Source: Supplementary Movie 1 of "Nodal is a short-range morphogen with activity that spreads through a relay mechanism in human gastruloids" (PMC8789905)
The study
The authors tag the endogenous signalling protein Nodal in human embryonic stem cells (ESI-017 line) and follow it in living cells, including cells grown as round micropatterned colonies that serve as a model of human germ layer patterning (2D gastruloids).

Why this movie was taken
It is part of the basic description of the tagged line, one of three movies with different added ligands (Activin, Wnt3A, BMP4); this is the Activin one. Both Nodal copies carry mCitrine (Nodal Cit/Cit), fused to the mature part of the protein. Yellow is taken to be mCitrine-Nodal and blue the nuclear marker CFP-H2B; the colours are not stated in the caption. Single panel showing one circular colony (micropatterns are 700 µm in diameter). Each frame is a maximum intensity projection from a spinning disk confocal, every 30 min for 43 h; the printed clock runs from 0 to 2580 min. Scale bar 100 µm. The Activin dose for this movie is not stated.

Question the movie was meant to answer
What happens to the level and location of tagged Nodal across the colony over time with Activin present?

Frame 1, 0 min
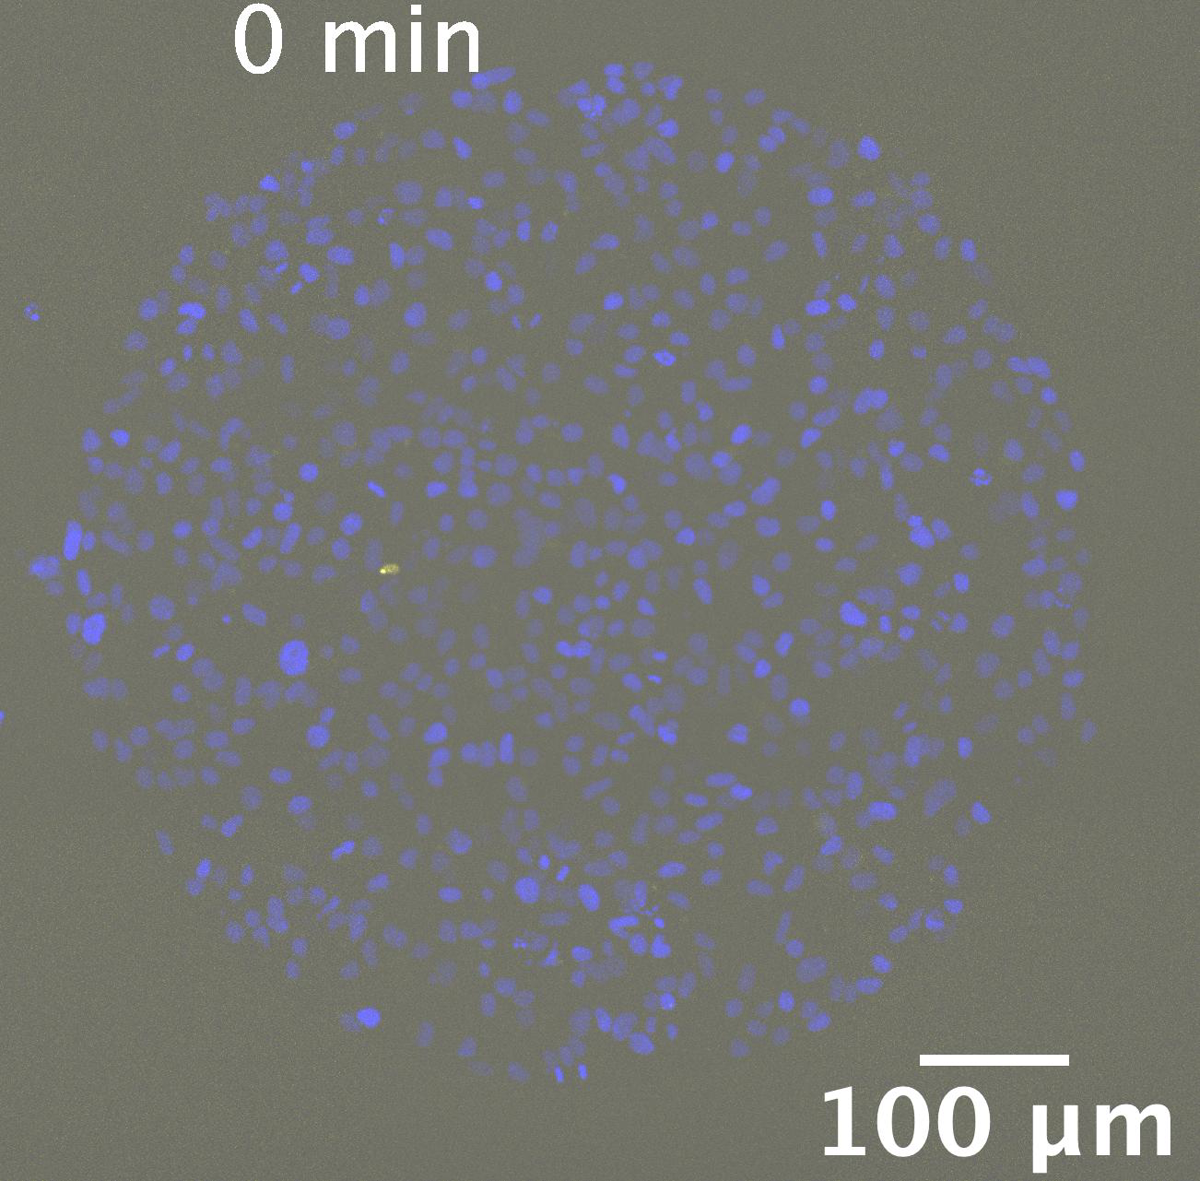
Human embryonic stem cells here form a disc-shaped epithelial colony, confined by the adhesive micropattern, in which every cell can both make and sense Nodal. In other work, Nodal is made as a proprotein, cleaved and secreted; the mature ligand binds activin-type receptors with a co-receptor of the CRIPTO family, and phosphorylated SMAD2/3 with SMAD4 enters the nucleus and, with FOXH1, switches on targets that include NODAL itself and its inhibitor LEFTY. Activin uses the same receptors without needing the co-receptor, so adding it asks whether SMAD2 signalling alone makes cells produce endogenous Nodal, where in the colony, and for how long. Because mCitrine sits on the mature part, its signal can report ligand in producing cells and ligand that has left them.

At the start, the colony is already populated out to its boundary, with CFP-H2B nuclei spread rather loosely and no obvious ring or dense centre. Nuclei differ in brightness, probably through uneven reporter expression and, in some, compact mitotic or dying chromatin. mCitrine-Nodal is not detectable above a haze that continues outside the colony, so any basal Nodal lies below detection. The lone bright speck left of centre is probably debris or a dying cell, not a Nodal source.

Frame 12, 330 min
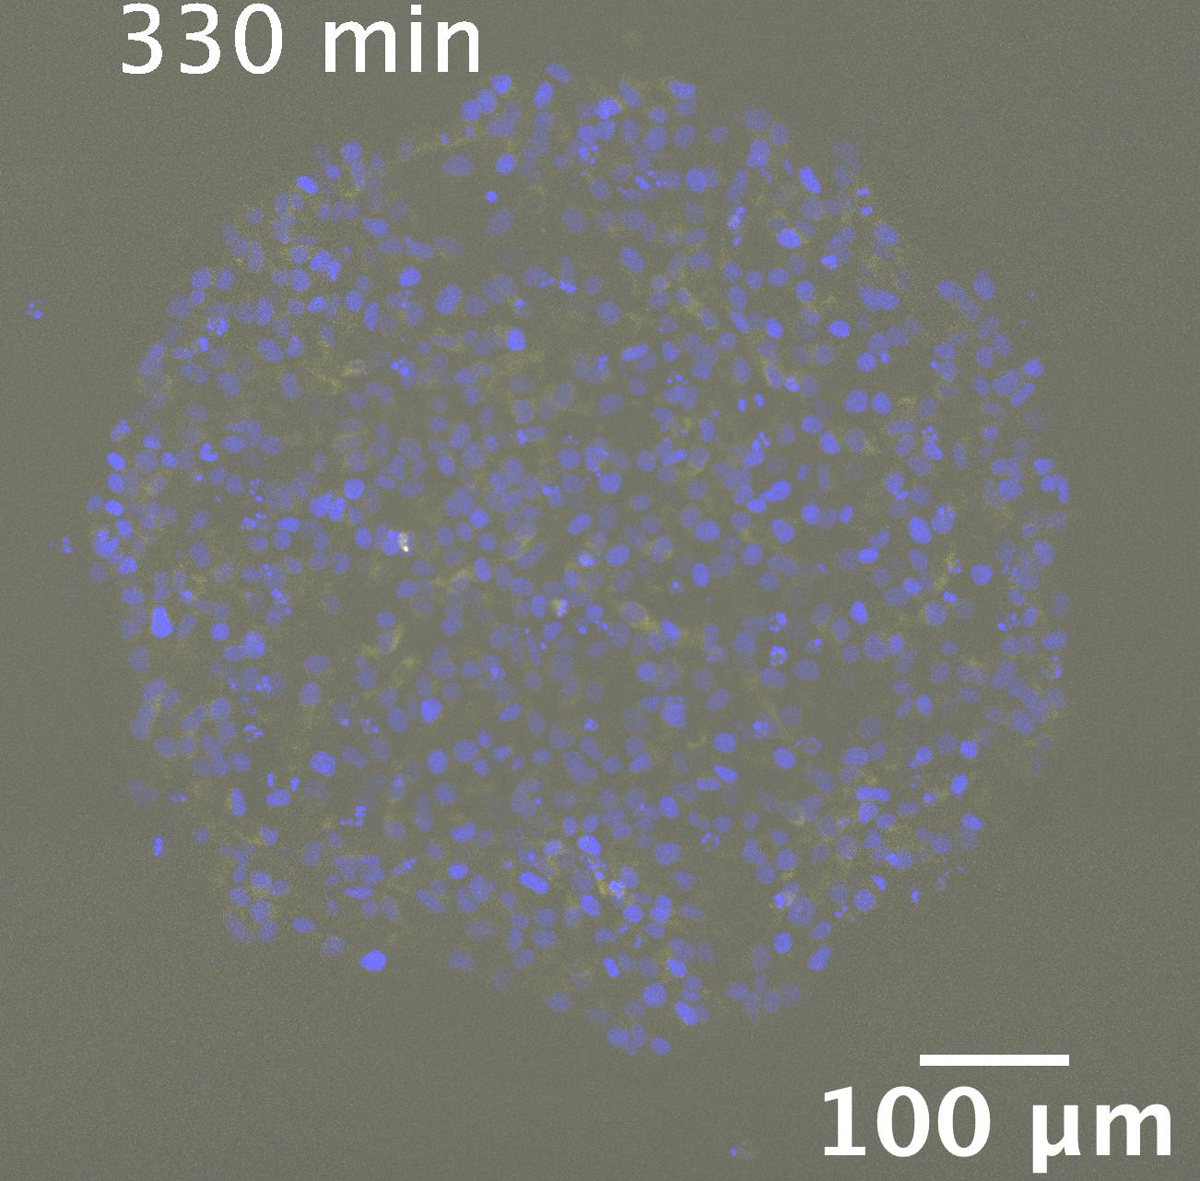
Scattered cells throughout the colony have begun accumulating Nodal. mCitrine-Nodal first rises above the haze at about 180-210 min and by 330 min forms faint patches and strands between nuclei, in the interior as well as near the edge. This distribution suggests signal in cell bodies or along their borders, though the projection cannot separate intracellular from secreted ligand. The delay fits SMAD2/3-driven NODAL transcription, followed by translation and mCitrine maturation. Activin is the likely trigger: a companion colony given BMP4 instead has only about a sixth of this signal at the same time, so plating and imaging alone do not explain the rise, although no untreated colony is shown. In other dense epithelia, basolateral receptors can restrict apical ligand responses to the edge; here, loose packing probably lets interior cells respond too. The patchiness may reflect differences in receptor access or NODAL inducibility.

Meanwhile, clusters of small CFP-H2B fragments indicate apoptosis in some cells. The margin also draws inward unevenly, most clearly after 270 min, probably through contraction or local loss of adhesion. Neither Nodal nor Activin need cause this, because the companion BMP4 colony retracts over the same hours with hardly any Nodal.

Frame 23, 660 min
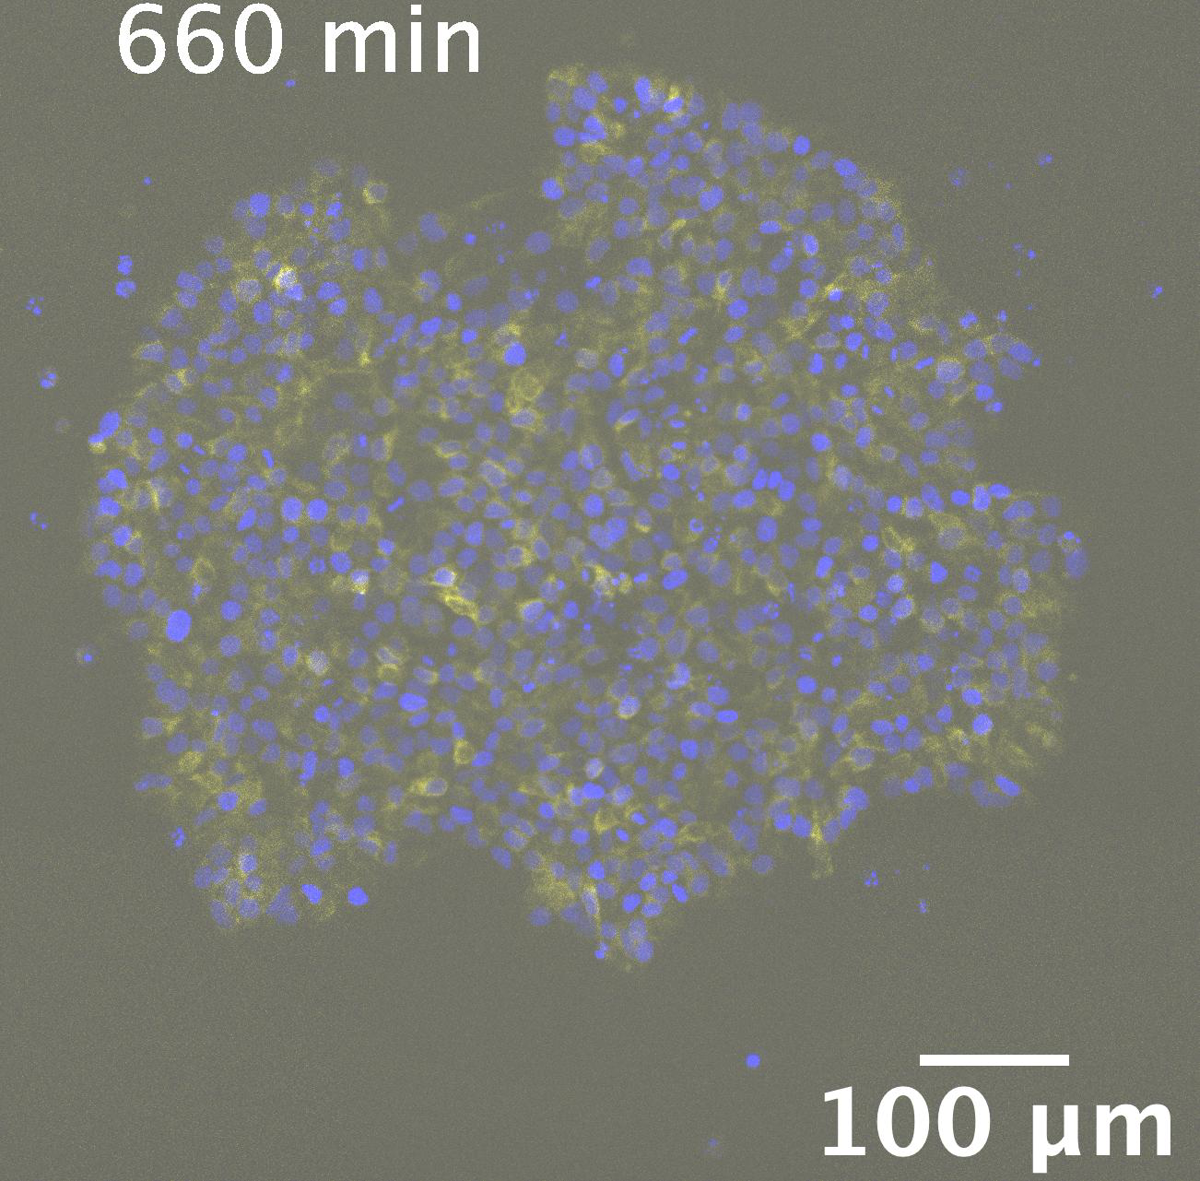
Many more cells are now accumulating Nodal, and the rise from 330 to 660 min is steady, with no plateau yet. Producing cells lie in both interior and margin beside dim neighbours, so there is no Nodal ring or travelling front. mCitrine-Nodal outlines cell bodies and encircles many nuclei, as expected for ligand in the secretory pathway or at the surface; the tag cannot tell uncleaved precursor from mature ligand. The haze outside does not visibly brighten, so any Nodal released into the medium is too dilute to detect. The climb does not require strong SMAD2/3 signalling to last this long: in other work on these cells, the SMAD4 response to Activin peaks and falls to a low baseline, yet NODAL and LEFTY1 transcription is sustained (PMC6398983). Nodal feedback may contribute, and LEFTY blocks Nodal but not Activin (PMC340941), which could let induction persist.

Meanwhile the sheet pulls into lobes and nuclei pack closer. Cells have given up about 17% of the starting area; most of that loss comes before 540 min, after which the notches deepen while total area changes little. Crowding may add to the projected signal, but individual cells also brighten. Fragmented nuclei outside the margin indicate continued death and shedding.

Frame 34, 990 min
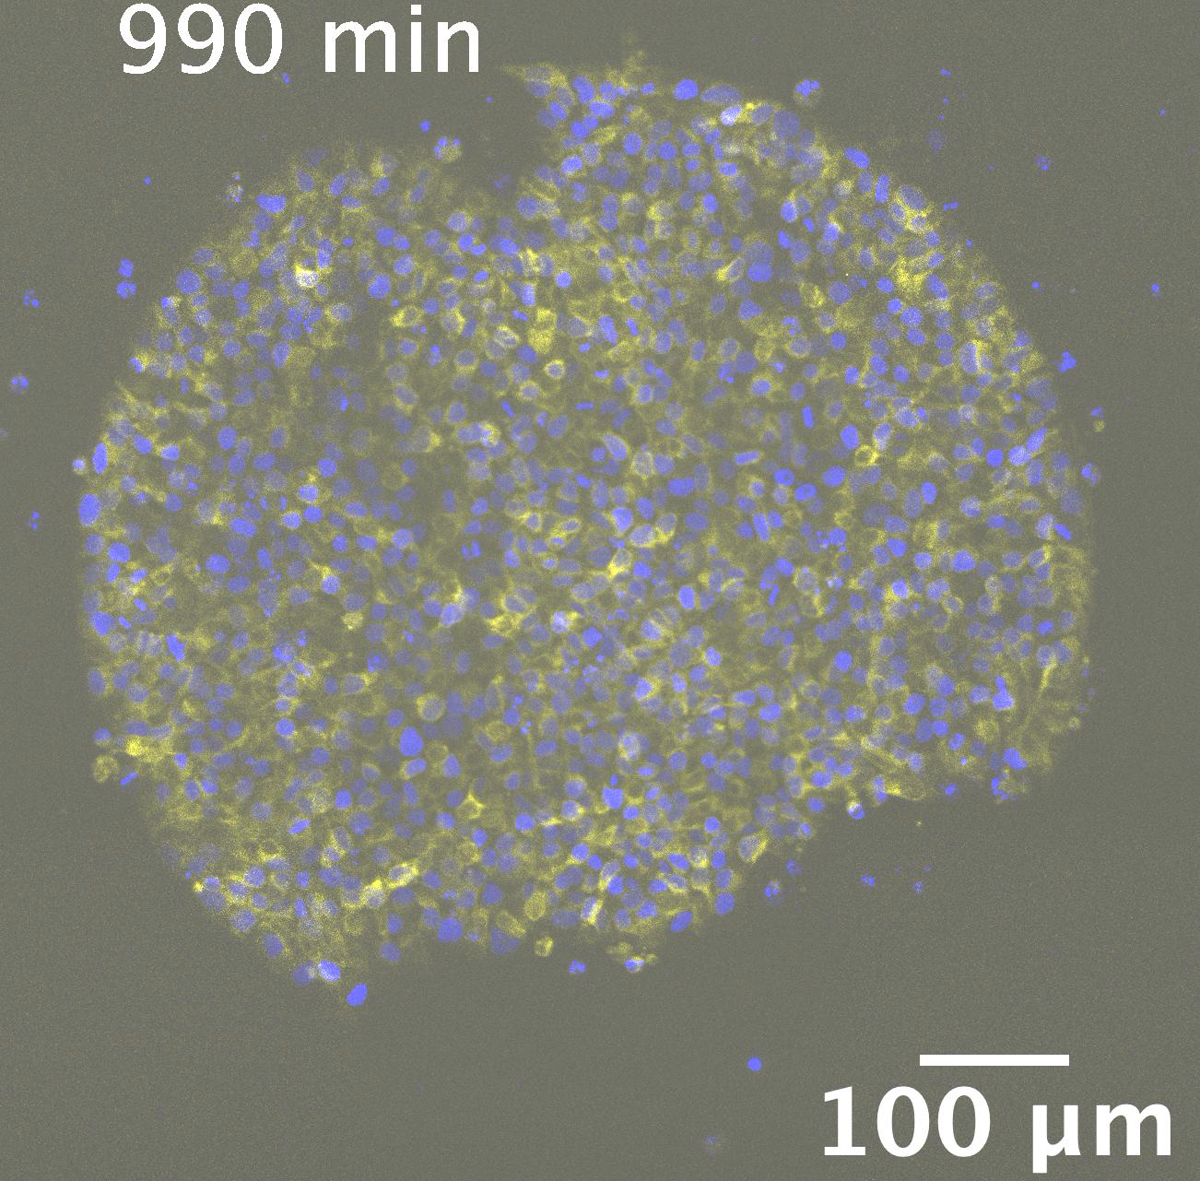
Nodal production keeps climbing and spreads to most cells, while the sheet recovers much of its disc shape. Mean mCitrine-Nodal within the tissue roughly doubles from 660 to 990 min with no plateau, in interior and margin alike, though dim patches persist and the cells within about 70 µm of the centre are somewhat the brightest. The signal rises as the sheet re-expands, so crowding alone is a poor explanation. More cells now have a bright rim around the nucleus, which suggests much of the tagged protein is still in the ER and secretory pathway; some also lies along cell borders, where surface ligand is possible. NODAL transcription that outlasts the early SMAD peak, perhaps with Nodal feedback, would explain the broad rise without a travelling front.

Cells refill the notches at different times: one flank by about 780-840 min and the opposite notch by about 930 min, while one deep notch only narrows and a flattened stretch of margin remains. The earlier retraction was therefore largely reversible, and the adhesive pattern there still supports cells. Spreading and probably proliferation reclaim it, despite continued shedding of fragments.

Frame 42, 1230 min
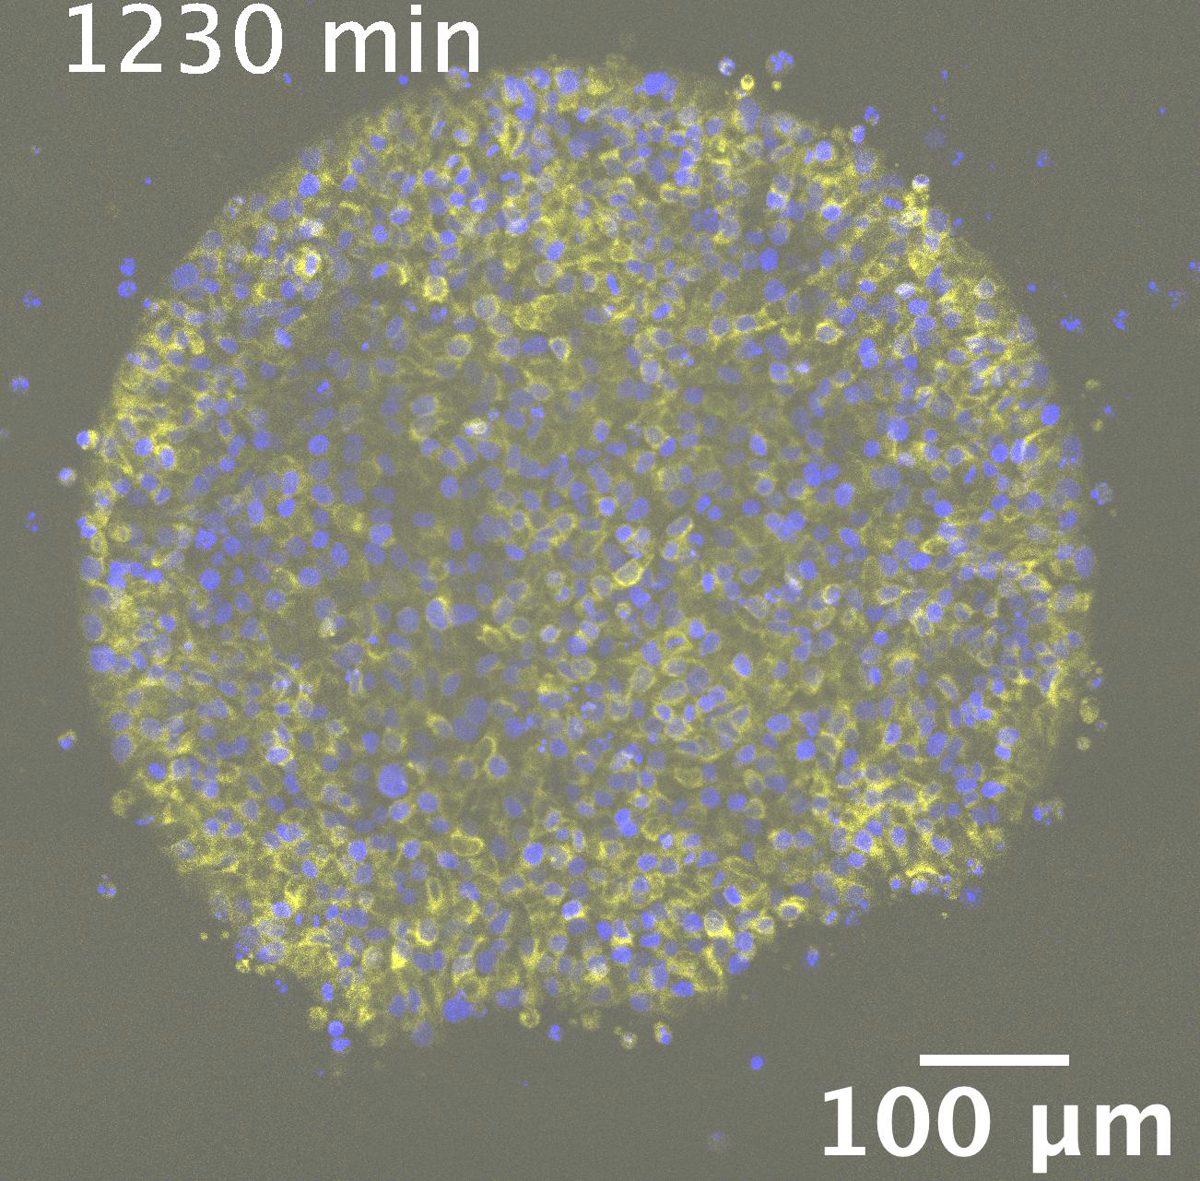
Nodal production is becoming biased toward the colony's outer zone, the first edge bias in this movie. mCitrine-Nodal keeps brightening in a broad, uneven peripheral band from about 1110 min, while the interior levels off and the once brightest central cells dim slightly. By 1230 min cells 20-40 µm from the margin carry roughly 1.4 times the interior signal. Scattered interior cells still have bright perinuclear rims, so induction has not ended there, and no narrow front is seen moving in or out.

One candidate cause is the restored epithelium itself: as cells pack and seal together, interior receptors may become less accessible to Activin in the medium, while edge cells stay exposed. In other micropatterned human colonies the SMAD2 response to Activin is indeed highest at the edge (PMC6234031). LEFTY accumulating inside could also weaken Nodal feedback. Neither is measured here, and thicker or more crowded margins could add to the projected signal.

Meanwhile, cells on the two sides of the remaining deep notch converge, narrowing it to a slit by about 1110 min and closing it by 1200 min. The other flattened margin advances more slowly and remains incomplete. Nuclear fragments outside the margin show that shedding continues.

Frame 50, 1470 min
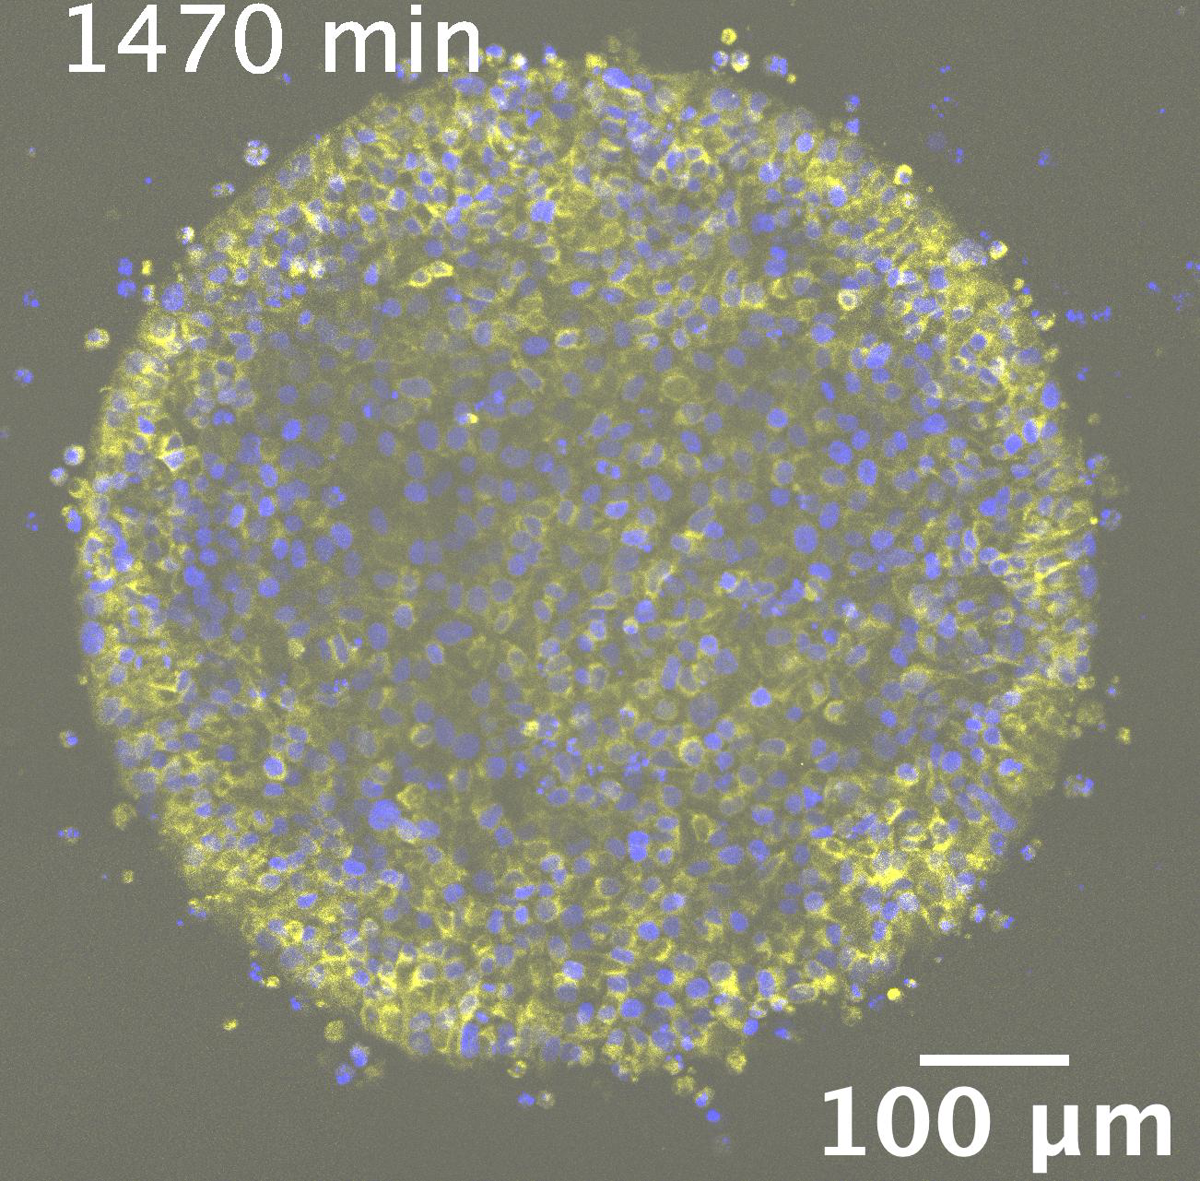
The colony is now resolving into a Nodal-rich outer zone around a quieter centre, and the contrast comes mainly from the edge still rising. mCitrine-Nodal in the outer 70 µm climbs by about a third between 1230 and 1470 min, whereas the interior mean barely changes and only its brightest perinuclear rims weaken slightly. Interior synthesis therefore probably just about matches secretion, degradation and dilution by division, while rim synthesis still exceeds loss. At half height the band is about 40-100 µm deep, depending on position. The contrast builds in place, with no front crossing the colony. It fits better receptor access at the edge or LEFTY-damped feedback inside. An edge-specific mesendoderm-like state could also sustain NODAL, but in other micropatterned colonies Activin alone produced no differentiation by 48 h (PMC6234031).

Cells also advance steadily across the last flattened margin, nearly completing the disc by 1440-1470 min. Those reaching the new edge contain Nodal too, and the bright cluster behind them persists. More rounded, mCitrine-bright bodies collect outside the perimeter, about twice as many as at 1230 min. They are probably shed cells, although dying cells can autofluoresce.

